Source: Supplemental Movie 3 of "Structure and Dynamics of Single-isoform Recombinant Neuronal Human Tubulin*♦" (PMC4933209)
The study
The authors make pure, unmodified human α1A/βIII-tubulin (a neuronal isoform) in insect cells, and examine the structure of its microtubules and their behaviour in vitro, with mixed brain tubulin as the comparison.

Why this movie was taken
It belongs to the cell-free assays of microtubule dynamics, and was filmed at a high frame rate so that fast changes at a microtubule end can be measured. In these assays, microtubules grow from stabilised GMPCPP seeds fixed in a flow chamber, with free tubulin and GTP at 30 °C. The tubulin is α1A/βIII; its concentration is not stated for this movie (related measurements used 9 µM). Imaging is label-free dark field: there is no fluorescent marker, and microtubules appear bright because they scatter light. Single small panel; the seed is not marked in the frames shown. Recorded at 40 frames per second; the printed clock, apparently min:s, runs from 00:00 to 00:24. About half of the file's frames may be duplicates. Scale bar 2.5 µm.

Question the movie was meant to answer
Does the length of the microtubule change over these seconds, and if so, how and how fast?

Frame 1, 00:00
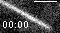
The system is a single microtubule built only from human α1A/βIII-tubulin, a neuronal isoform, without motors or associated proteins, so any change in length should come from the tubulin itself. αβ-dimers carrying GTP join the ends of protofilaments, which associate side by side into a hollow tube. β-tubulin hydrolyses its GTP after incorporation, leaving a GDP lattice that is strained and held together by a cap of recently added GTP-tubulin. In other in vitro work, growth at micromolar tubulin is slow, around a micrometre per minute, whereas loss of the cap (catastrophe) lets protofilaments peel outward and the polymer shorten many times faster. Fast filming is suited to following that second phase.

At the start the microtubule is a long, nearly straight, continuous polymer, as expected of a stiff tube. About 6 µm lies in view, with one end inside the field and the rest running out of it, so length changes can be read at this end. Its scattering weakens over the last few hundred nanometres, which could mean an uneven, tapered tip or simply thermal swinging of a free end. The seed is unmarked, so I cannot assign plus or minus, and one frame cannot say whether this end is growing, paused or already shrinking.

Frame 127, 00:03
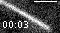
The microtubule neither lengthens nor shortens measurably over these three seconds: its free end stays within about 0.2 µm of where it began, no more than the scatter between moments. Fast shrinkage, often 10-30 µm/min in other in vitro work, would have removed roughly 0.5-1.5 µm by now, so this end is not in that phase. The end probably still keeps enough GTP-tubulin to hold its protofilaments together, although the cap itself is invisible here. Growth near 1 µm/min would add only about 0.05 µm, so slow growth and pause remain indistinguishable.

The polymer sways slightly, and its outer part dims at about 1 s, then regains its scattering with the end in the same place. Lattice loss and regrowth could not plausibly reverse so quickly. More likely, thermal bending carried the free segment briefly out of focus, so the weak signal at the tip need not mean a tapered structure.

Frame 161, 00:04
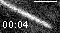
The microtubule holds its length through this further second or so, and what moves is the whole free arm. Its tip swings sideways by about 0.2 µm, while the part nearest the field edge hardly shifts and the displacement grows toward the tip. That is how a stiff tube held at one place should behave: water molecules buffet the unattached length, and the polymer is probably anchored through its seed at or near the field edge. Sideways motion cannot be told from measurement error over the first 2-3 µm from that edge and rises steadily beyond it, so the clamp could even lie within view.

Along the axis the end stays within about 0.05 µm of where it was, so there is no sign of elongation. There is still no sustained retreat after four seconds, which strengthens the case against rapid shrinkage. Over one second, growth and pause remain inseparable, and the protective GTP-tubulin cap is inferred.

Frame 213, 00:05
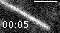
The microtubule still shows no measurable net change in length, so this end has not visibly entered catastrophe. Growth at about 1 µm/min should have added nearly 0.1 µm over these first five seconds, whereas the end, if anything, lies about 0.05 µm nearer the anchored side. That makes steady elongation unlikely: the end is probably paused, or losing tubulin as fast as it gains it. So small a difference could also come from slight tilting of the arm, and it cannot by itself mark the start of depolymerisation, which should continue in one direction.

The clearer motion is again bending of the free arm. Its tip swings across by roughly 0.2 µm within about 0.3 s, comes back, and then mostly wanders within 0.1 µm of its mean line. Such quick reversals fit thermal buffeting of an anchored, elastic tube better than steady drift. The lattice stays continuous and nearly straight throughout.

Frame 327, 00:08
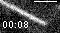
The microtubule has probably switched from a stable end to rapid depolymerisation, and the switch is gradual over about a second. Its tip holds until about 5.5 s, creeps back by 0.2 µm or so up to about 6.8 s, then retreats steadily at roughly 27 µm/min, so that about 0.7 µm is gone by 8 s. The retreat now far exceeds the earlier wavering and keeps one direction, and its speed is within the range for shrinkage in other in vitro work.

The likely cause is catastrophe: the stabilising GTP-tubulin cap is lost, so strained GDP-protofilaments curl outward and release subunits from the end. The slow start could be the last of the cap eroding before most protofilaments are free to peel, but neither the cap nor the curls are resolved here. The remaining lattice stays continuous, as expected if subunits leave only from the tip, and the arm still sways sideways by about 0.2 µm. The tip scatters well up to its new end, arguing against simple defocus. The whole polymer sliding lengthwise remains possible, because its anchor is unmarked, but continued retreat would favour disassembly.

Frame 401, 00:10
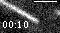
The microtubule is now clearly depolymerising. Its free end retreats another 0.8 µm toward the anchored side in just under 2 s, roughly 27 µm/min, bringing the total loss to about 1.5 µm. Small hesitations along the way are no larger than the positional scatter, so I would not call them pauses, and the end shows no rescue.

Sustained retreat in one direction strengthens the catastrophe reading and makes lengthwise sliding less likely, although the unmarked anchor cannot exclude it. If the tube has the usual 13-14 protofilaments of 8-nm dimers, this stretch released about 1,400 dimers, some 700-800 per second. That speed is plausible because the energy of earlier GTP hydrolysis is stored as lattice strain, and each protofilament that peels away probably removes support from its neighbours.

The remaining shaft stays straight and unbroken, so loss is confined to the end. The tip is faint and ragged at moments, which could reflect uneven or splayed protofilaments, but noise and swaying could produce the same appearance.

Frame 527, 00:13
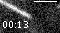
The microtubule keeps depolymerising, but its end nearly stalls on the way. The free end retreats at about 25 µm/min until 10.8 s, hardly moves between about 10.9 and 11.6 s, creeps back more slowly until about 12.4 s, and then resumes at about 23 µm/min. Across the slow stretch it averages only about 9 µm/min. This is more than tip error: the uncertainty after averaging is about 0.02-0.03 µm, whereas fast shrinkage would have removed another 0.3 µm during the stall alone. In all, about 0.9 µm goes in 3 s, bringing the loss to about 2.4 µm.

The stall suggests that the lattice met here resists peeling, perhaps because a cluster of unhydrolysed GTP-tubulin or a lattice defect lies at this place. In other in vitro work, built-in islands of slowly hydrolysed nucleotide cut shortening from 0.49 to 0.16 µm/s [PMC3260198], close to the drop seen here, although no island is visible in this polymer. A chance fluctuation in the number of peeling protofilaments is also possible. The end does not regrow measurably, so this is a brief interruption and not a rescue.

The remaining shaft stays straight and continuous, so loss is still confined to the end. As the stall begins, a thin, faint projection appears beyond the brighter shaft and soon disappears; a few protofilaments outlasting their neighbours could produce it, but noise is equally possible.

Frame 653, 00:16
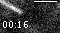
The microtubule continues to depolymerise, its free end withdrawing about another 1.1 µm toward the anchored side in roughly 3 s. That averages close to 20 µm/min, or about 550-600 dimers per second, and brings the loss to about 3.6 µm. The pace is uneven: near 23 µm/min at first, about 13 µm/min between 14 and 15 s, then back to 22-26 µm/min. The slowing is milder than the stall near 11 s and the end never stops, so it is no evidence of rescue.

The average has not drifted steadily up or down as the polymer has shortened, so the rate does not appear to depend on how much lattice remains. That fits subunits leaving only from the end, with each loss usually exposing equally unstable GDP-tubulin behind it. The short-term changes in pace probably reflect how many protofilaments are peeling at once, or patches of firmer lattice, which this movie cannot separate. The remaining shaft is continuous and its tip retreats along nearly the same axis. The end looks frayed once, late in the thirteenth second, but noise could explain it. The GMPCPP seed, which should resist disassembly, has evidently not been reached.

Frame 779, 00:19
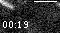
The microtubule is still shrinking from the same catastrophe, without pause or rescue: its free end withdraws about another 1.0 µm toward the anchored side in roughly 3 s. That is about 20 µm/min, or 500-550 dimers per second, bringing the loss to about 4.6 µm and leaving about 1.6 µm in view. The retreat is smoother than before: the pace varies between about 12 and 28 µm/min over fractions of a second, but the end does not stall.

This steadier run suggests that the lattice exposed here is mostly ordinary GDP-tubulin. In other in vitro work, leftover GTP-tubulin patches are proposed rescue sites [PMC3260198]; none visibly acts in this stretch. The end appears bent or blunt at moments, too briefly to identify curling protofilaments.

A separate scatterer flickers at the opposite field edge. It could be another microtubule's swaying tip or an aggregate, but it lies several micrometres beyond the retreating end and shows no connection to it.

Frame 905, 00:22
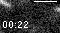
The microtubule has stopped depolymerising. Its free end withdraws another 0.4 µm at an undiminished 22 µm/min or so until about 20.4 s, then halts within a fraction of a second and holds to within about 0.03 µm for the next two seconds. At the earlier pace about 0.7 µm should have gone during the hold, so it outlasts the stall seen near 11 s by far. Total loss is about 4.9 µm, leaving about 1.3 µm in view.

The simplest explanation is that the GDP lattice is used up and the end has reached the GMPCPP seed, whose barely hydrolysed nucleotide keeps protofilaments straight and bonded. The abruptness of the halt fits a boundary between two kinds of lattice. So does the bending seen earlier, which is what a tube clamped roughly 1 µm inside the field would show, near where the end now rests. If so, the seed extends into view. A pause or early rescue on remaining lattice is also possible; no regrowth is visible, but at 1 µm/min it would be barely detectable so soon. The remnant looks a little broader and dimmer than the lost shaft did, but that stretch looked the same from the start, so its appearance says nothing new about the stop.

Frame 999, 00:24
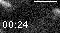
The microtubule remains stable: its end holds for another two seconds within about 0.03 µm, leaving about 1.3 µm in view. The hold now lasts about 4.5 s, during which shrinkage at 20 µm/min would have removed all the visible remnant. This strengthens the view that the end has reached the GMPCPP seed, whose lattice resists peeling, although the unmarked seed leaves a pause on residual GDP lattice possible. The end has not lengthened measurably either; in other in vitro work, regrowth from such seeds took a median of 27 s [PMC3260198], so its absence here is no surprise.

Overall, this end was stable for nearly 6 s, began to retreat slowly, then lost most of its 4.9 µm between about 6.8 and 20.4 s, averaging about 20 µm/min and some 8,000 dimers in all, with one near-stall around 11 s but no rescue.

The separate scatterer at the opposite edge sways by about 0.4-0.5 µm but stays nearby. A free small particle would probably have diffused farther, so it may be another microtubule's tip or a tethered aggregate.

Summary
The microtubule is built from α1A/βIII-tubulin alone, so its length depends on tubulin adding to or leaving its ends. In the standard model, recently added GTP-tubulin caps a strained GDP lattice; when the cap is lost, protofilaments peel outward and release subunits.

From 0 to about 5.5 s, the visible end held its position to within about 0.05 µm, with about 6.2 µm of polymer in view, while thermal motion swung the free arm sideways. The end then crept back by about 0.2 µm and, from about 6.8 s, shrank rapidly, probably by catastrophe. It had lost about 1.5 µm by 10 s and 4.6 µm by 19 s, while the remaining shaft stayed straight and continuous, so loss was confined to the end. Shrinkage nearly stalled at about 11 s, then resumed. It stopped abruptly at about 20.4 s, and a remnant of roughly 1.3 µm persisted to 24 s, probably because the end had reached the GMPCPP seed. No regrowth was visible. The cap, curled protofilaments and seed are inferred, not seen.

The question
Yes, the microtubule shortens. Its length is nearly unchanged from 0 to 5.5 s (frames at 00:00 and 00:05), falls by about 4.9 µm by 20.4 s (00:10 and 00:19), and then holds (00:22 and 00:24). Average rapid shrinkage is about 20 µm/min, or 550-600 dimers per second if it has 13-14 protofilaments. Two shrinkages of one microtubule in the paper's slower recording of the same isoform run at a similar 21-24 µm/min. The rate is not constant: it is about 25 µm/min at first, falls to about 9 µm/min between 10.8 and 12.4 s, and afterwards averages 20 µm/min.

The movie answers clearly for the net change and its speed. It answers only partly for how: it supports catastrophe and loss from the tip, but cannot resolve the mechanism or identify the end as plus or minus. Before shrinkage, steady growth near 1 µm/min is unlikely, since the end moved slightly the other way. One microtubule cannot give a typical rate for this isoform.

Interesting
1. Shrinkage almost stops for about 0.7 s near 11 s, with 4.3 µm of polymer left in view, and then resumes without regrowth. I am fairly sure of the event, less of its cause. A patch of unhydrolysed GTP-tubulin, a lattice defect or a chance drop in peeling could explain it; in other work artificial islands slow shortening about threefold [PMC3260198]. Following repeated shrinkages of one microtubule would show whether defects recur at one place, and a label for GTP-like lattice would test the first idea.

2. Disassembly stops within a fraction of a second, leaving a stable remnant. The seed is the likely reason: the arm bent as if clamped roughly 1 µm inside the field, and in the slower recording shrinkage halts at or close to the marked seed. A pause on GDP lattice could look the same over 4.5 s. A marked seed and longer filming would separate them.

3. The scatterer at the opposite edge is barely detectable at first, clearer from about 7 s, and shifts sideways by about 0.8 µm yet keeps returning. It could be the free tip of another microtubule, or a tethered aggregate. Confidence is low. A wider field would identify it, and its fluctuations could then report filament stiffness.

